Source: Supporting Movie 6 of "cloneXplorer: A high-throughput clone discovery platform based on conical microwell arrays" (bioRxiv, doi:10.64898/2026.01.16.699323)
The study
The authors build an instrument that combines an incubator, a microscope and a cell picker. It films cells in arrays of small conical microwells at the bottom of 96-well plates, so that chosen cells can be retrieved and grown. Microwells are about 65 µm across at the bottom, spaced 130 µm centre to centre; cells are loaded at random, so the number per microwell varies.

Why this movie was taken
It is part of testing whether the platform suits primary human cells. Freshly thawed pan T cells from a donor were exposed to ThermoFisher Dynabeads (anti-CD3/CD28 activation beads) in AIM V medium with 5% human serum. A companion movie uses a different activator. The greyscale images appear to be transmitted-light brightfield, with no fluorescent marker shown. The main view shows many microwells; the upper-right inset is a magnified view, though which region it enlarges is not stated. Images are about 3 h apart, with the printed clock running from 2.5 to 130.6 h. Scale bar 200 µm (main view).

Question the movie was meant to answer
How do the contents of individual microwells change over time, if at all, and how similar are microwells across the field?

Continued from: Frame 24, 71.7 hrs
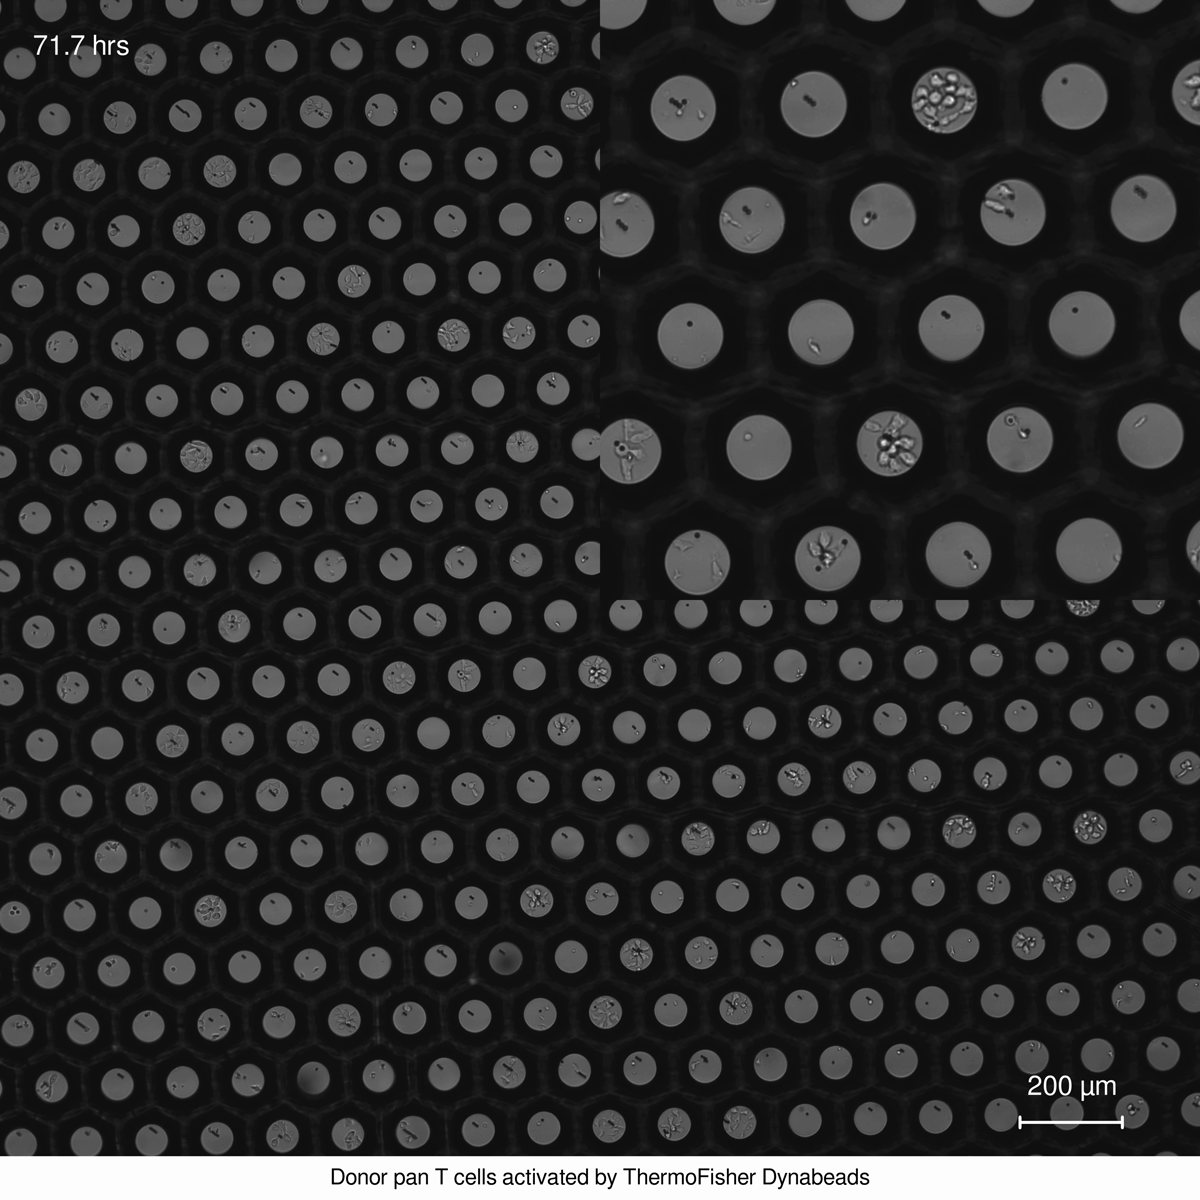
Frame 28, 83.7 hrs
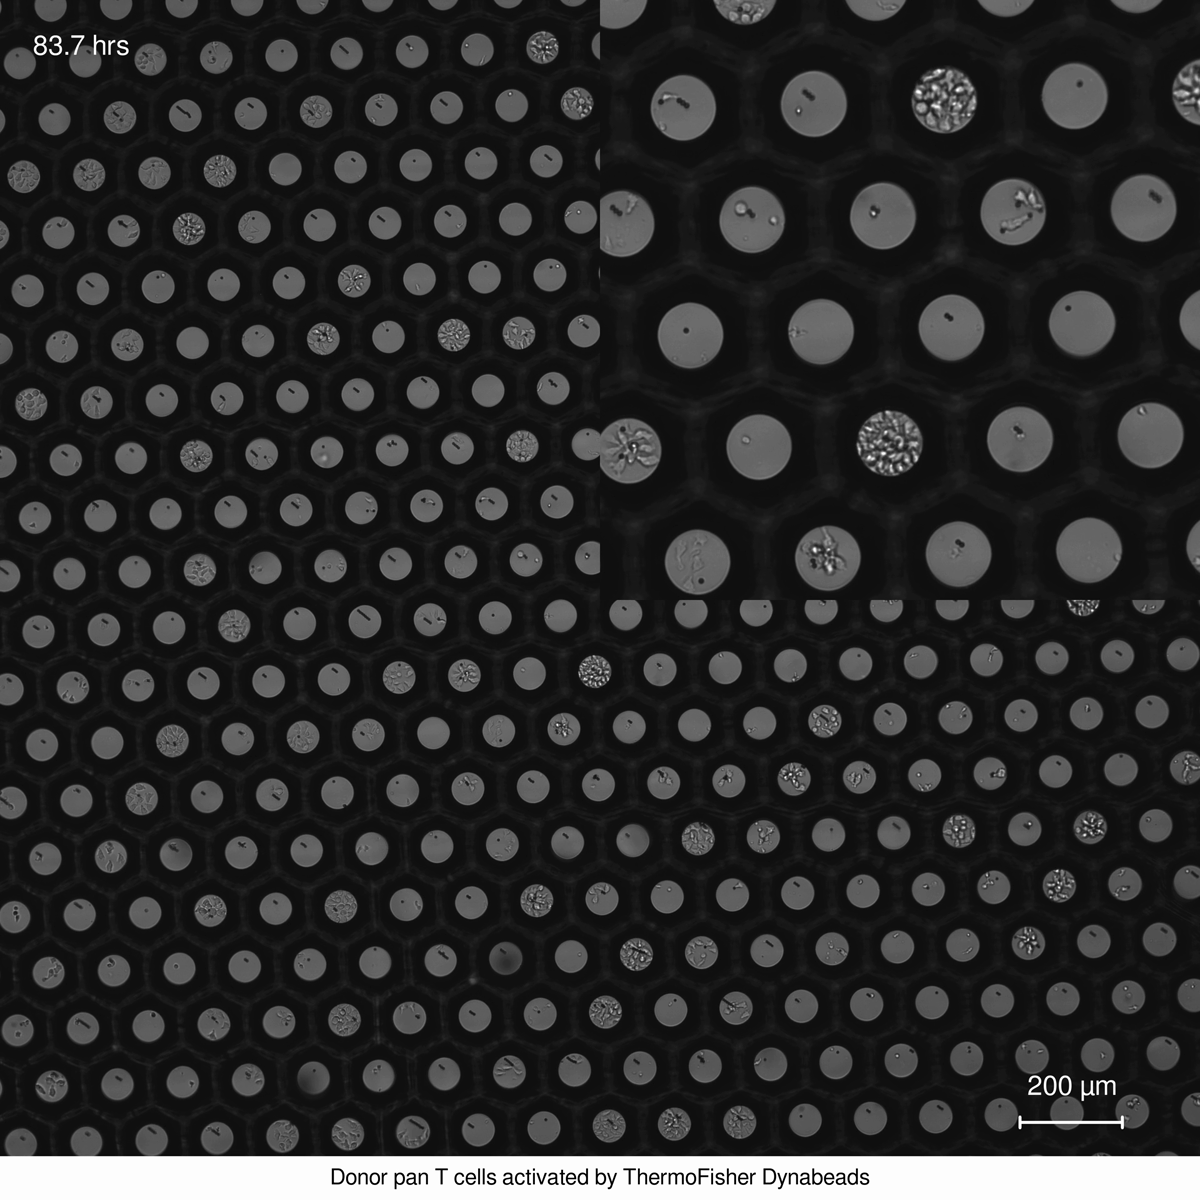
The expanding T-cell clones are now approaching the capacity of their microwells, while one late responder appears to die. The magnified blast well holds eight to ten separable cells at 68.7 to 71.7 h and roughly eighteen elongated ones by 74.7 h, which one nearly synchronous round of division would explain; sister T cells are known to divide in close step (PMC5121331, mouse). By 83.7 h several dozen compact cells pack the floor, and overlap makes counts unreliable.

In the well where a bead-bound cell had just split in two, one daughter turns granular by 74.7 h and both dwindle, leaving by 80.7 h only small bright specks fixed to the beads. This looks like death after a first division; some human CD8 T cells do undergo apoptosis after CD3/CD28 activation (PMC7150490), though brightfield cannot name the pathway.

Later responders follow. In the single-bead well, one cell balls up to about 13 µm beside the bead at 74.7 h, and by 77.7 h about five thin cells replace three. A neighbouring clone grows modestly around its beads, and another disperses and gathers again.

Other bead-bearing wells still hold only a few cells. In one, two stretched cells have rounded up by 83.7 h, possibly before mitosis, though a similar rounding there at 74.7 h led to no division. The bead-free cells remain single.

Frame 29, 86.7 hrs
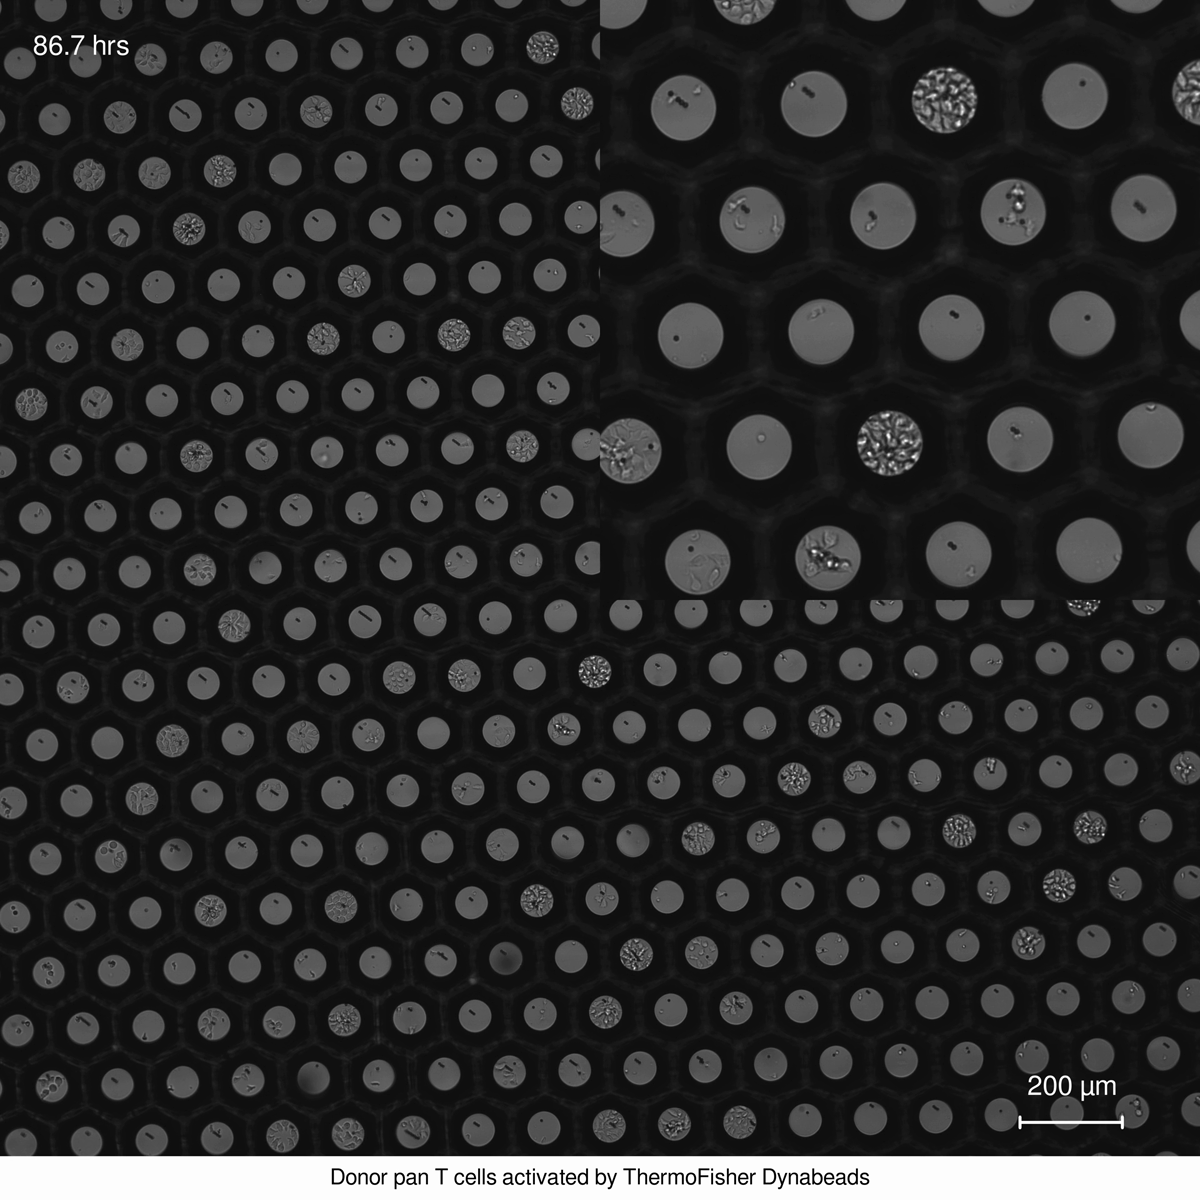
A slow responder has probably just divided, which supports the mitotic reading of the rounding seen at 83.7 h. In the magnified well where two cells had rounded, the larger one touching the bead pair, three stretched cells now lie apart. A T cell typically rounds for mitosis and respreads within an hour or so, so the division itself would fall between images. A neighbouring clone with several beads also goes from three bodies to four: one long, pale cell that held a bead at each end is replaced by two pale cells, probably daughters. The thin cells of the single-bead well have crawled to new places but still number about five.

Elsewhere the change is mainly motility. The rosette-forming clone pulls into a tighter core along its beads, with broad cells spread around it, and one single cell, beside its beads for most of the first 84 h, leaves them for the wall. The packed blast well stays full, its cells slightly more elongated, so further division cannot be counted. The bead-free cells remain single. Beads shift in several wells without a moving cell, again showing that bead movement alone does not prove contact.

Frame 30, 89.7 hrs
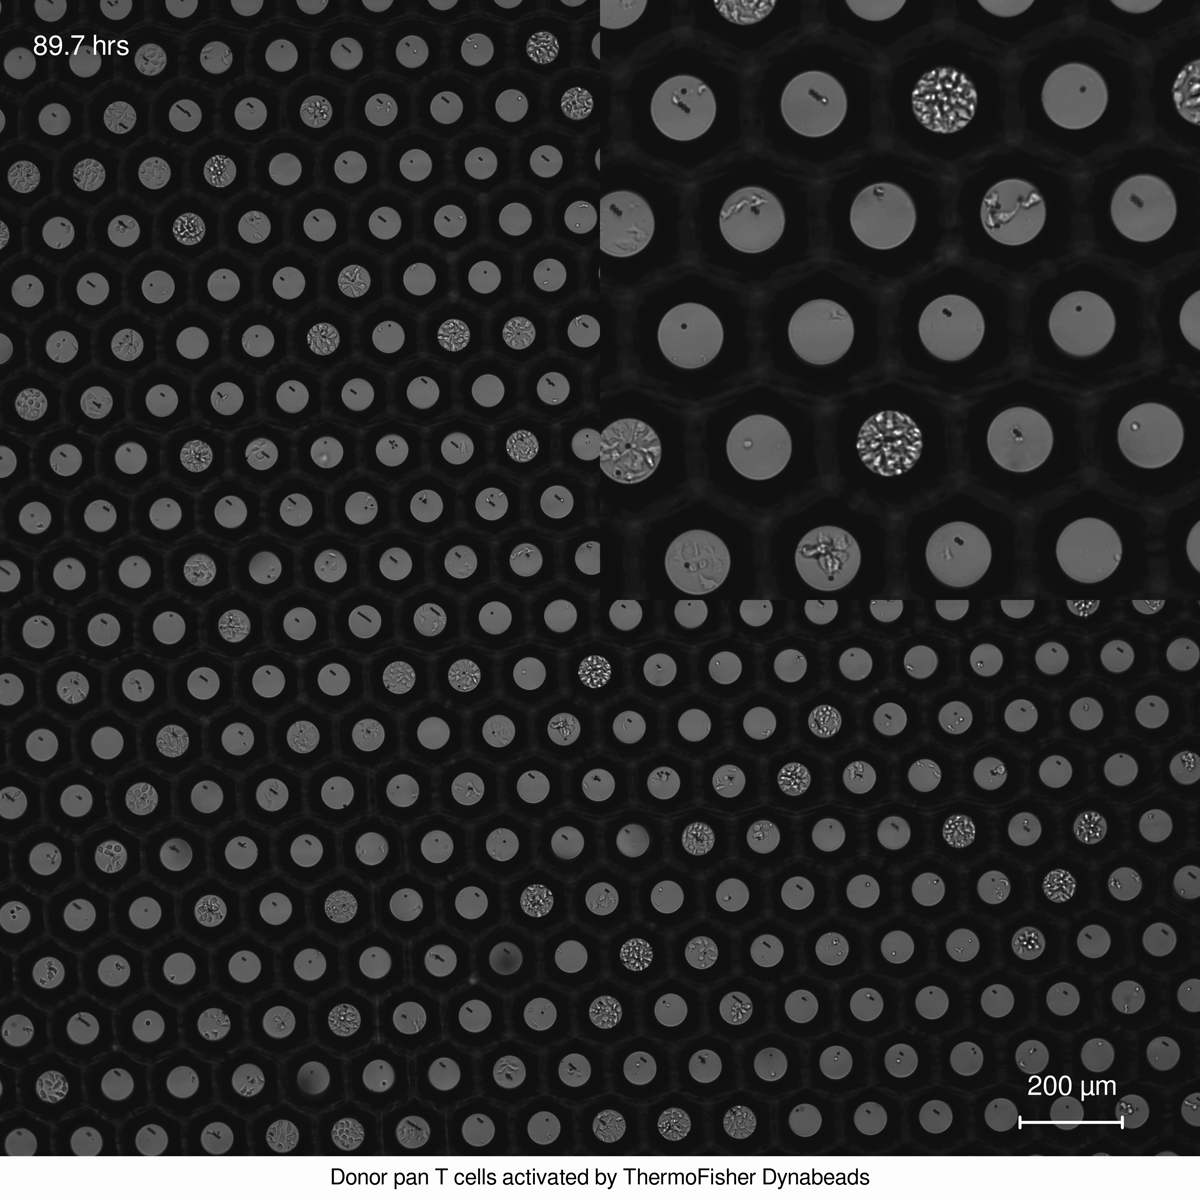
The T cells spent this interval mostly rebuilding contacts with beads and with each other, a reminder that activated blasts keep crawling between divisions. The three stretched cells of the slow responder have gathered into a chain beside their bead pair. Their number is unchanged, which keeps a recent division plausible.

In a neighbouring well, a cell and its beads lie together at the wall; the cell may have hauled them by its anti-CD3/CD28 contacts, but beads without a cell wander comparable distances. In the next, a compact cluster has opened into a stretched chain and its beads have been pulled apart, which free bead groups do not do and which therefore points to cell force. In a crowded well at the edge of the magnified view, cells now radiate around one bead, much like the earlier rosettes.

The single-bead well shows two similar, rounded bodies side by side near its bead, possibly new daughters, though touching cells could look the same. The cell that left its beads has moved back toward them without clear contact. The bead-free cells remain single, and the packed well stays uncountable.

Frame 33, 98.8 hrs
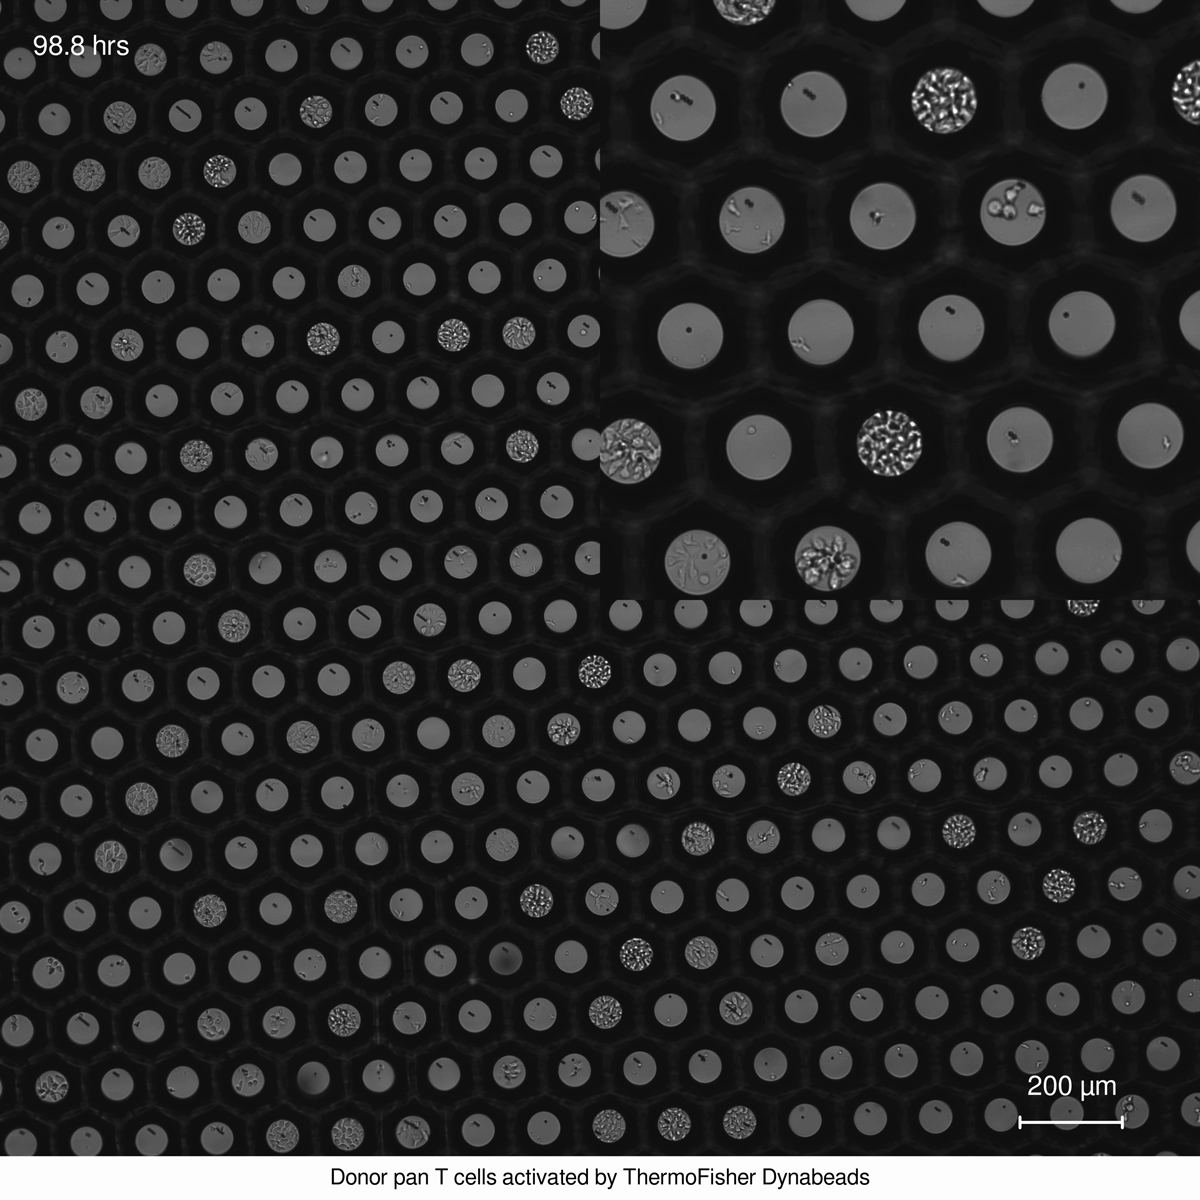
The later-starting clones are now catching up. In the rosette-forming well, the T cells open out, then regroup by 98.8 h as about ten plump blasts radiating from the centre, more than could be resolved at 89.7 h. The thin cells of the single-bead well now number perhaps eight, which strengthens the earlier tentative sign of division there.

The slow responder's chain separates into at least three cells, so their earlier gathering was temporary. In a neighbouring well, stretched cells clump on the beads, spread, then mostly round up by 98.8 h, possibly before mitosis. At the edge of the magnified view, cells round at 95.7 h and respread by 98.8 h, but any gain in number is uncertain.

The bead-free crawler crosses most of its well in 3 h, averaging at least about 0.3 µm/min, yet remains single, so motility does not require clonal growth. The round bead-free cell and one bead-holding cell also stay single, while the packed well remains uncountable.

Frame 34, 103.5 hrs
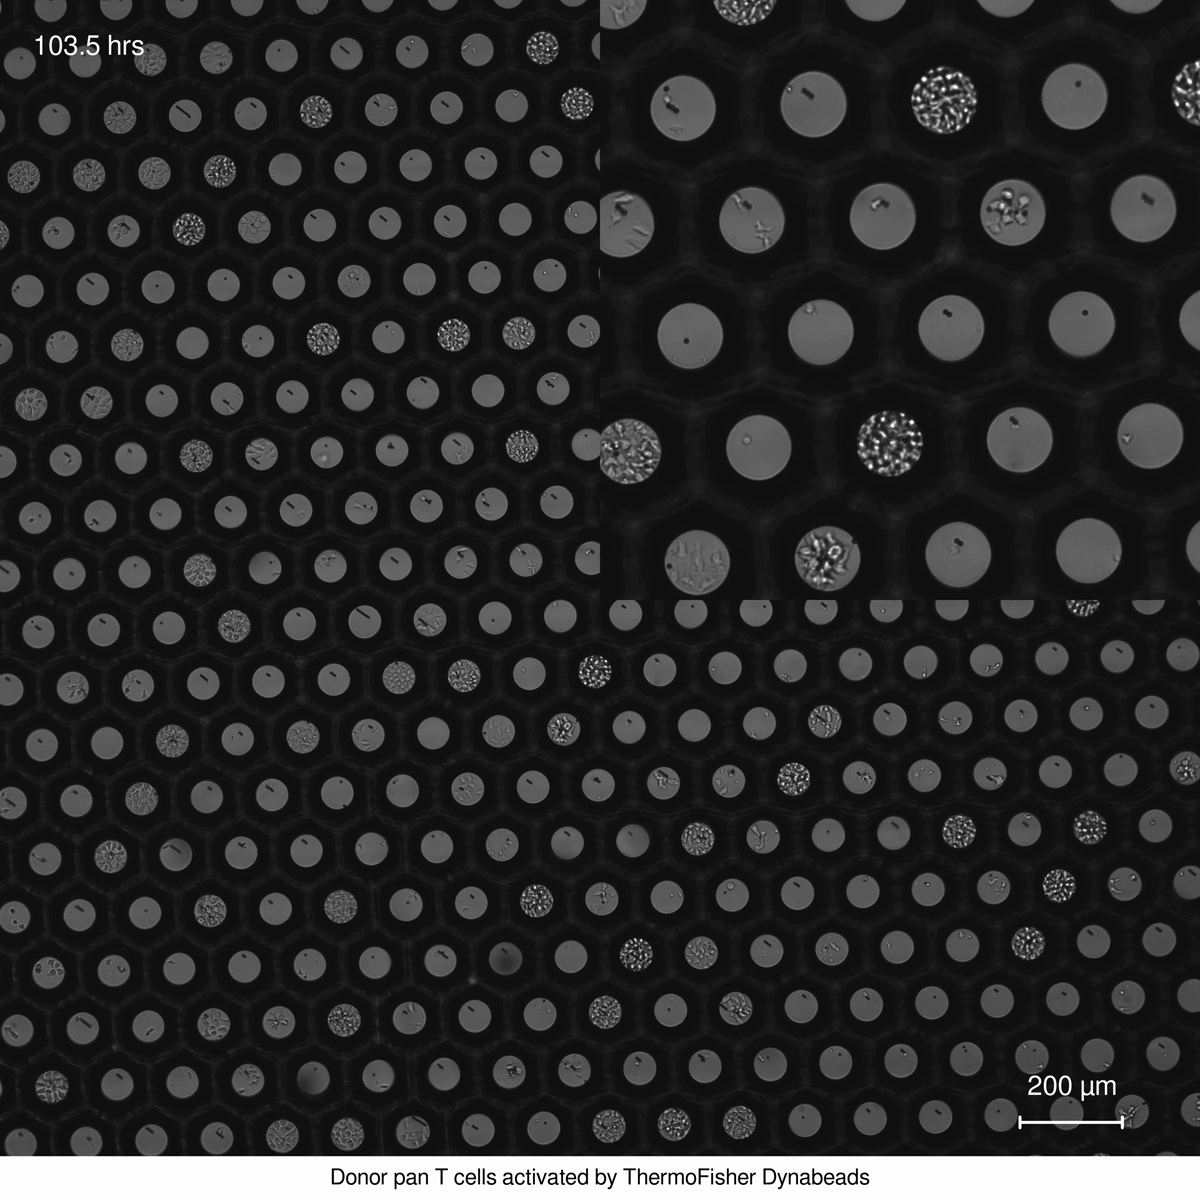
Several T-cell clones are still dividing, and the latest images support the mitotic reading of the rounding seen at 98.8 h. In that magnified well, about four or five plump cells have become perhaps six to eight smaller, mostly respread bodies around the beads. Cleavage probably fell within this longer, 4.7 h gap. The crowded well at the edge goes from long, radiating cells to a tighter mosaic of compact ones, consistent with further division, though crowding alone could shorten them.

In the rosette well, the plump blasts narrow into stretched cells and a bead now sits at the wall, still joined to the group by a drawn-out cell. The single-bead well keeps roughly eight or more thin cells, and its bead has moved across to the wall; they may have pushed it, but the bead in a well without cells also shifts far in this gap. The cell that left its beads is now stretched beside them, so separation did not end its search.

One bead-free crawler has reached another wall and looks rounder, yet it and the other bead-free cells remain single.

